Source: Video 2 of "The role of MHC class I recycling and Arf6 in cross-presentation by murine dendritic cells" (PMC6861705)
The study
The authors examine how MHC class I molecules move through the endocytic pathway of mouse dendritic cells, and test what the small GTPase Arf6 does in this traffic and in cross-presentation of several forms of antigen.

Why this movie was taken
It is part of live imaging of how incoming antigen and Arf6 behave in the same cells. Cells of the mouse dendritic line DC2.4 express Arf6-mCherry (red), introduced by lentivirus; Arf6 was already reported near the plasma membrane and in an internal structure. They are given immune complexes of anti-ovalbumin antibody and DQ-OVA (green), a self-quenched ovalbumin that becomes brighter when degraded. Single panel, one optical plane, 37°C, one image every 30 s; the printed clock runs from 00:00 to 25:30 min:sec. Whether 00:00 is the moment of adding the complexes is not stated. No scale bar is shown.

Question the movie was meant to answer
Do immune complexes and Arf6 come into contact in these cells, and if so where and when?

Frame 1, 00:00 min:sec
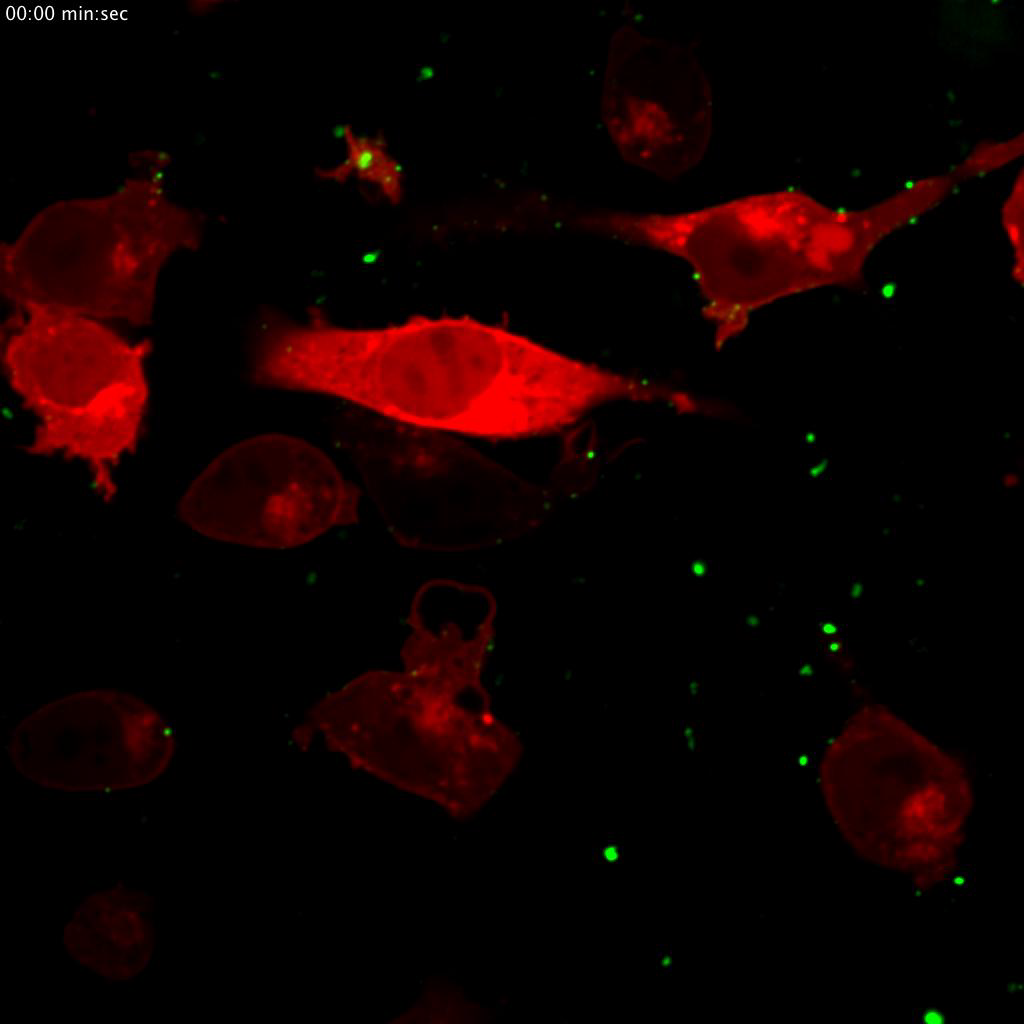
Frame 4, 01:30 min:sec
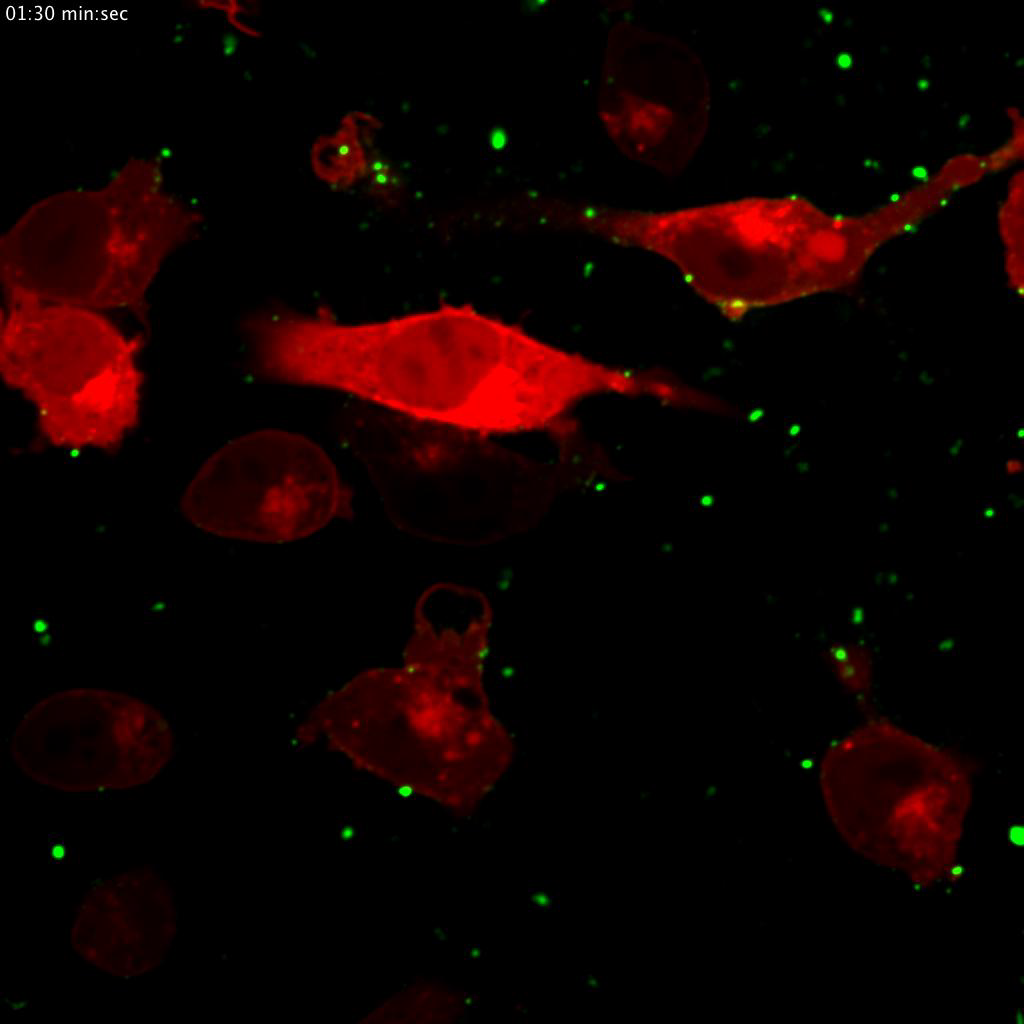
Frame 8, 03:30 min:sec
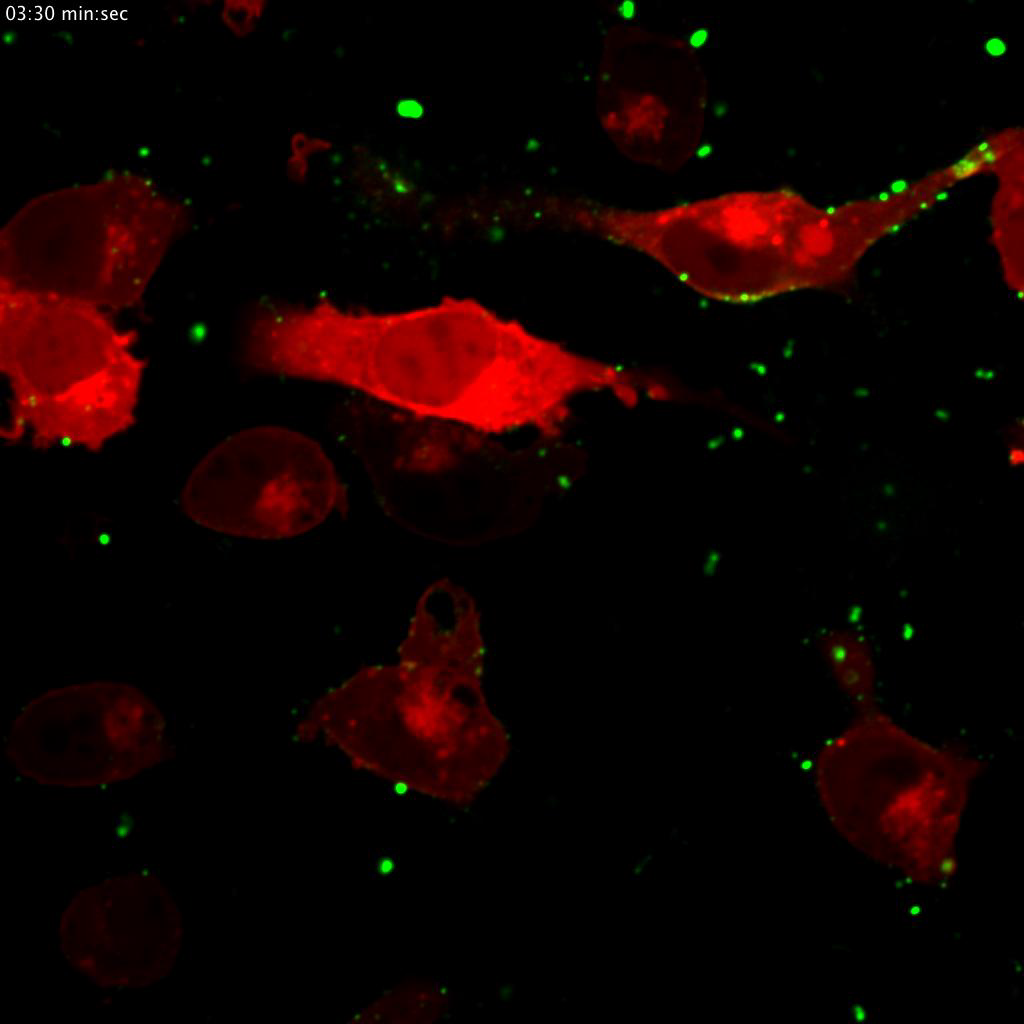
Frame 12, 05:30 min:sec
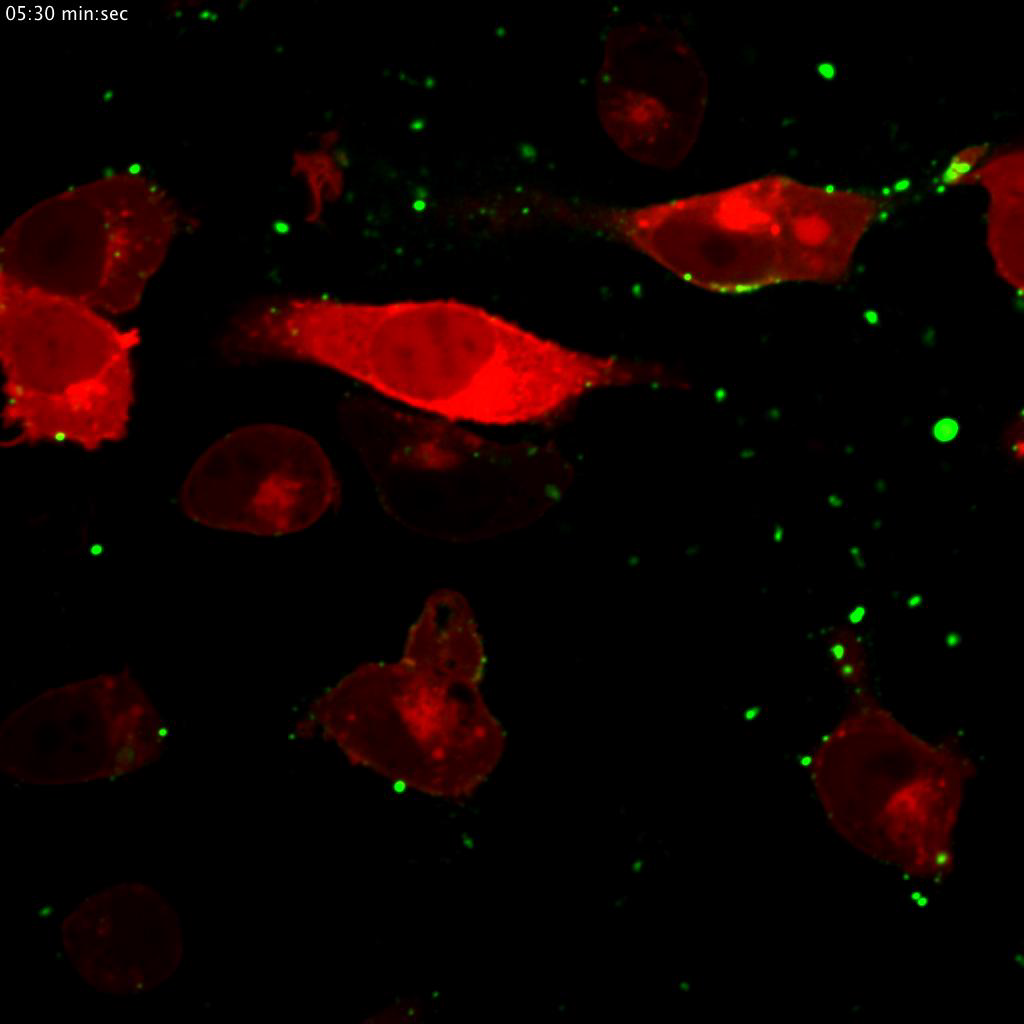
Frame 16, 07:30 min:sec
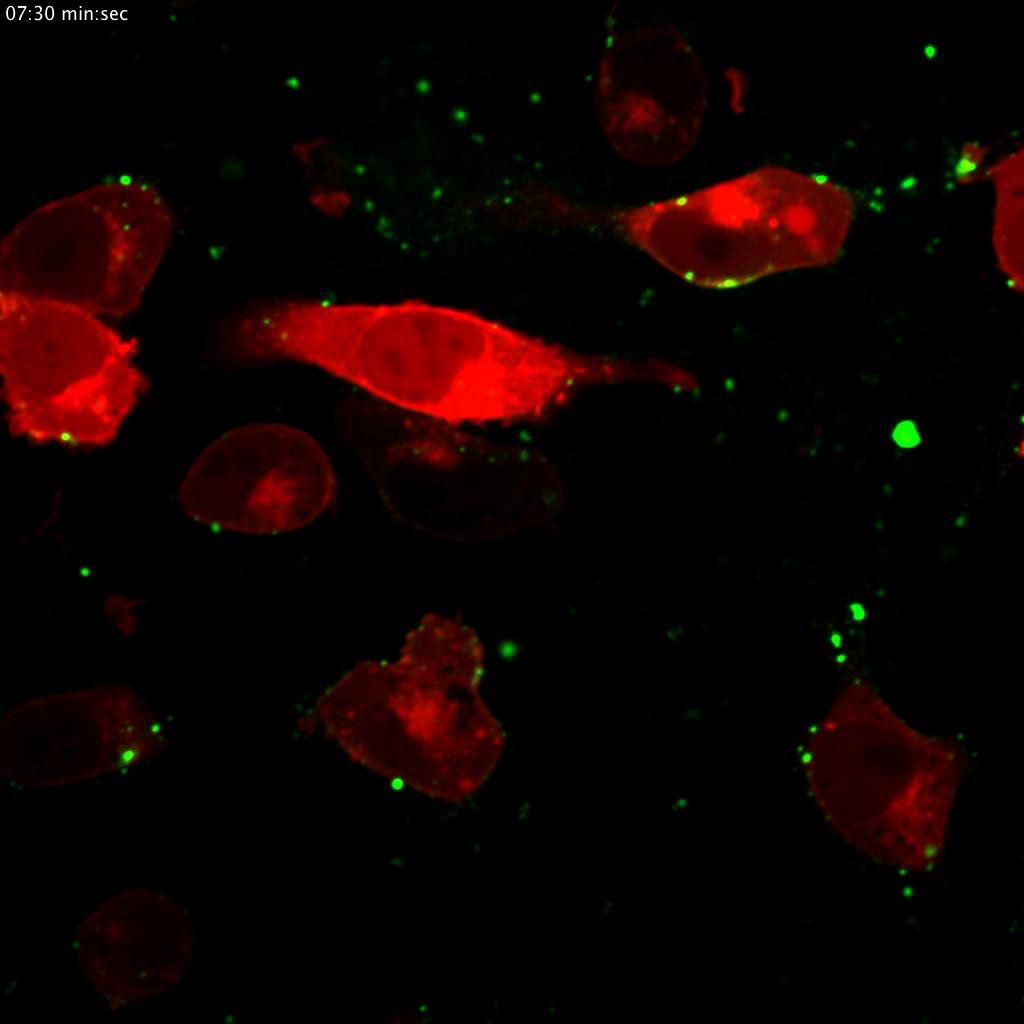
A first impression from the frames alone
Antigen gathers into a stationary field on a distant thin process, beside an antigen-poor ruffling tip. Frames: at first a few complexes line a faint process that runs from the elongated cell toward the spiky profile, which carries complexes in frames 1-6. From about frame 8 the profile persists as a small Arf6 crescent with little antigen, while many puncta appear between it and the cell. By frames 33-52 these form a compact group that keeps its place for many minutes. The faint Arf6 haze lies mostly on the cell-body side of the group, with only partial overlap. Inference: the notes treat the profile and the process separately, but the profile may be the ruffling tip of this process, rising into the plane. Retrograde actin flow could sweep bound complexes back from the tip into a holding zone far from the cell body. This would be a peripheral antigen depot that forms without delivery to the juxtanuclear Arf6 store. Settling of complexes onto a thin sheet, or an unlabelled cell below the plane, are the main alternatives.

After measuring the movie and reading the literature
Shortening dendritic cell gathers surface antigen together
In one dendritic cell, antibody-antigen clumps scattered along a long thin extension are drawn together as the cell shortens, and the extension then thickens into a lobe carrying them.

The first reader saw antigen gather on a thin process beside an antigen-poor ruffling tip, and proposed that actin flow sweeps it back into a stationary depot. The gathering is real in this one cell. The cause is not tested, and a simpler one fits.

Early on, the spiky Arf6 profile carries complexes; from frame 10 it has almost none. Puncta spread along the faint process draw together and slow after about frame 40. In image coordinates they arrive from both sides: 19 of 20 tip-side tracks move right, and none of 18 tracks nearest the body does. Twelve tracking settings agree.

That looked like flow toward a local centre, partly away from the cell body. It is not. The body itself advances toward the group, its nucleolus by about 74 px. Relative to the body, 20 of 20 tip-side tracks approach it, while the 18 near tracks travel with it: 11 slightly toward, 7 slightly away. The cell is shortening, and the complexes between its body and its retracting tip are brought together. Flow from the tip could add to this; velocity fits cannot separate the two, and no inhibitor or actin label exists.

Video 3 continues the field. The haze becomes a thick lobe joined to the cell by a continuous neck, with interior red like that cell's cytoplasm. So the complexes probably lay on the cell's own thin distal part. A touching second cell remains possible. A focus change between the files exaggerates the emergence, and the puncta spread apart again across the process late on, which contraction alone does not explain.

The reader's 'depot without delivery to the juxtanuclear Arf6 store' holds for the time filmed. Red at the antigen equals its surroundings at frames 40 and 52 and exceeds them by about half at the end of Video 3. Free complexes show little red, so bleed-through is minor. But the rise is uneven, starts at the focus change, and is one site. Whether antigen is inside is unknown.

The paper reports Arf6 meeting complexes at the surface of another cell (Fig 9I). It does not describe this gathering in what I read; Fig S6 holds only flow cytometry. Inward movement of IgG-receptor clusters from the pseudopod edge is known in macrophages. What is left as new is the place, an outlying lobe, in one cell, with no independent repeat. A z-stack with membrane and actin labels, a surface quench and an actin inhibitor would decide it.

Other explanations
1. Retrograde actin flow from the tip as the main cause (first reader). 15%. For: 20/20 tip-side tracks approach the body once its advance is removed; the profile empties. Against: right-hand puncta show little motion relative to the body (11 of 18 toward, mean 0.5 px/min). No inhibitor.

2. A second, low-lying cell touching the first. 12%. For: the lobe is cell-sized; a low body appears in Video 3 beside the right-hand cell, carrying complexes; Video 6 has green fields with no visible Arf6 outline. Against: continuous neck, matching interior intensity, no second nucleus seen.

3. Settling, focus or new arrivals only. 3%. For: green in the region rises about 6-fold; focus changes at the join. Against: ordered tracks over 12 settings.

4. A two-sided flow into a local centre, including motion away from the body. Tested and not supported: in the body's frame the right-hand tracks co-move.

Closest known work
PMC4789268 (opened at passages), nearest: macrophage FcgammaR-IgG clusters form at the pseudopod edge, leave it after about 3-5 min and move to the centre of the contact. Same: IgG ligand, ruffling edge, inward motion. Differs: ventral contact on a bilayer; here added complexes on a shortening dendritic-line cell, gathered on its outlying part.

PMC2518865 (opened): virus particles ride actin retrograde flow on protrusions at 2.2 +/- 0.8 um/min to the cell body. Differs: faster, inhibitor-tested.

PMC5299216 (opened): beads on lamellipodia move rearward with actin polymerisation. Differs: fibroblast, bead.

PMC6861705, the source (opened): antigen-Arf6 contact in another cell.

Left as new: only the instance, with the gathered group on the distal part and not at the juxtanuclear store, in 1 cell.

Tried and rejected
- My first reading, two-sided flow with some antigen moving away from the cell body: rejected after measuring the body's own advance. It held only in image coordinates.
- Template tracking of the body gave -8 px and is discarded: the same call's mask centroid moved -58 px over frames 1-49 and the nucleolus, checked by eye, moved -74 px. The 'relative to body' counts in a check are therefore void; its lab-frame counts stand.
- The regional median drift (about -10 px in x) does not describe this cell.
- Flow against contraction by fit: not separable.
- Other cells: weak x trends in the lower, right and right-process boxes (r about -0.45), none in two boxes with 6-7 tracks. Not counted as repeats.
- Right-hand cell: its puncta also leave it and end on a body seen in Video 3, but y diverges. Lead only.
- Video 1 not quantified.

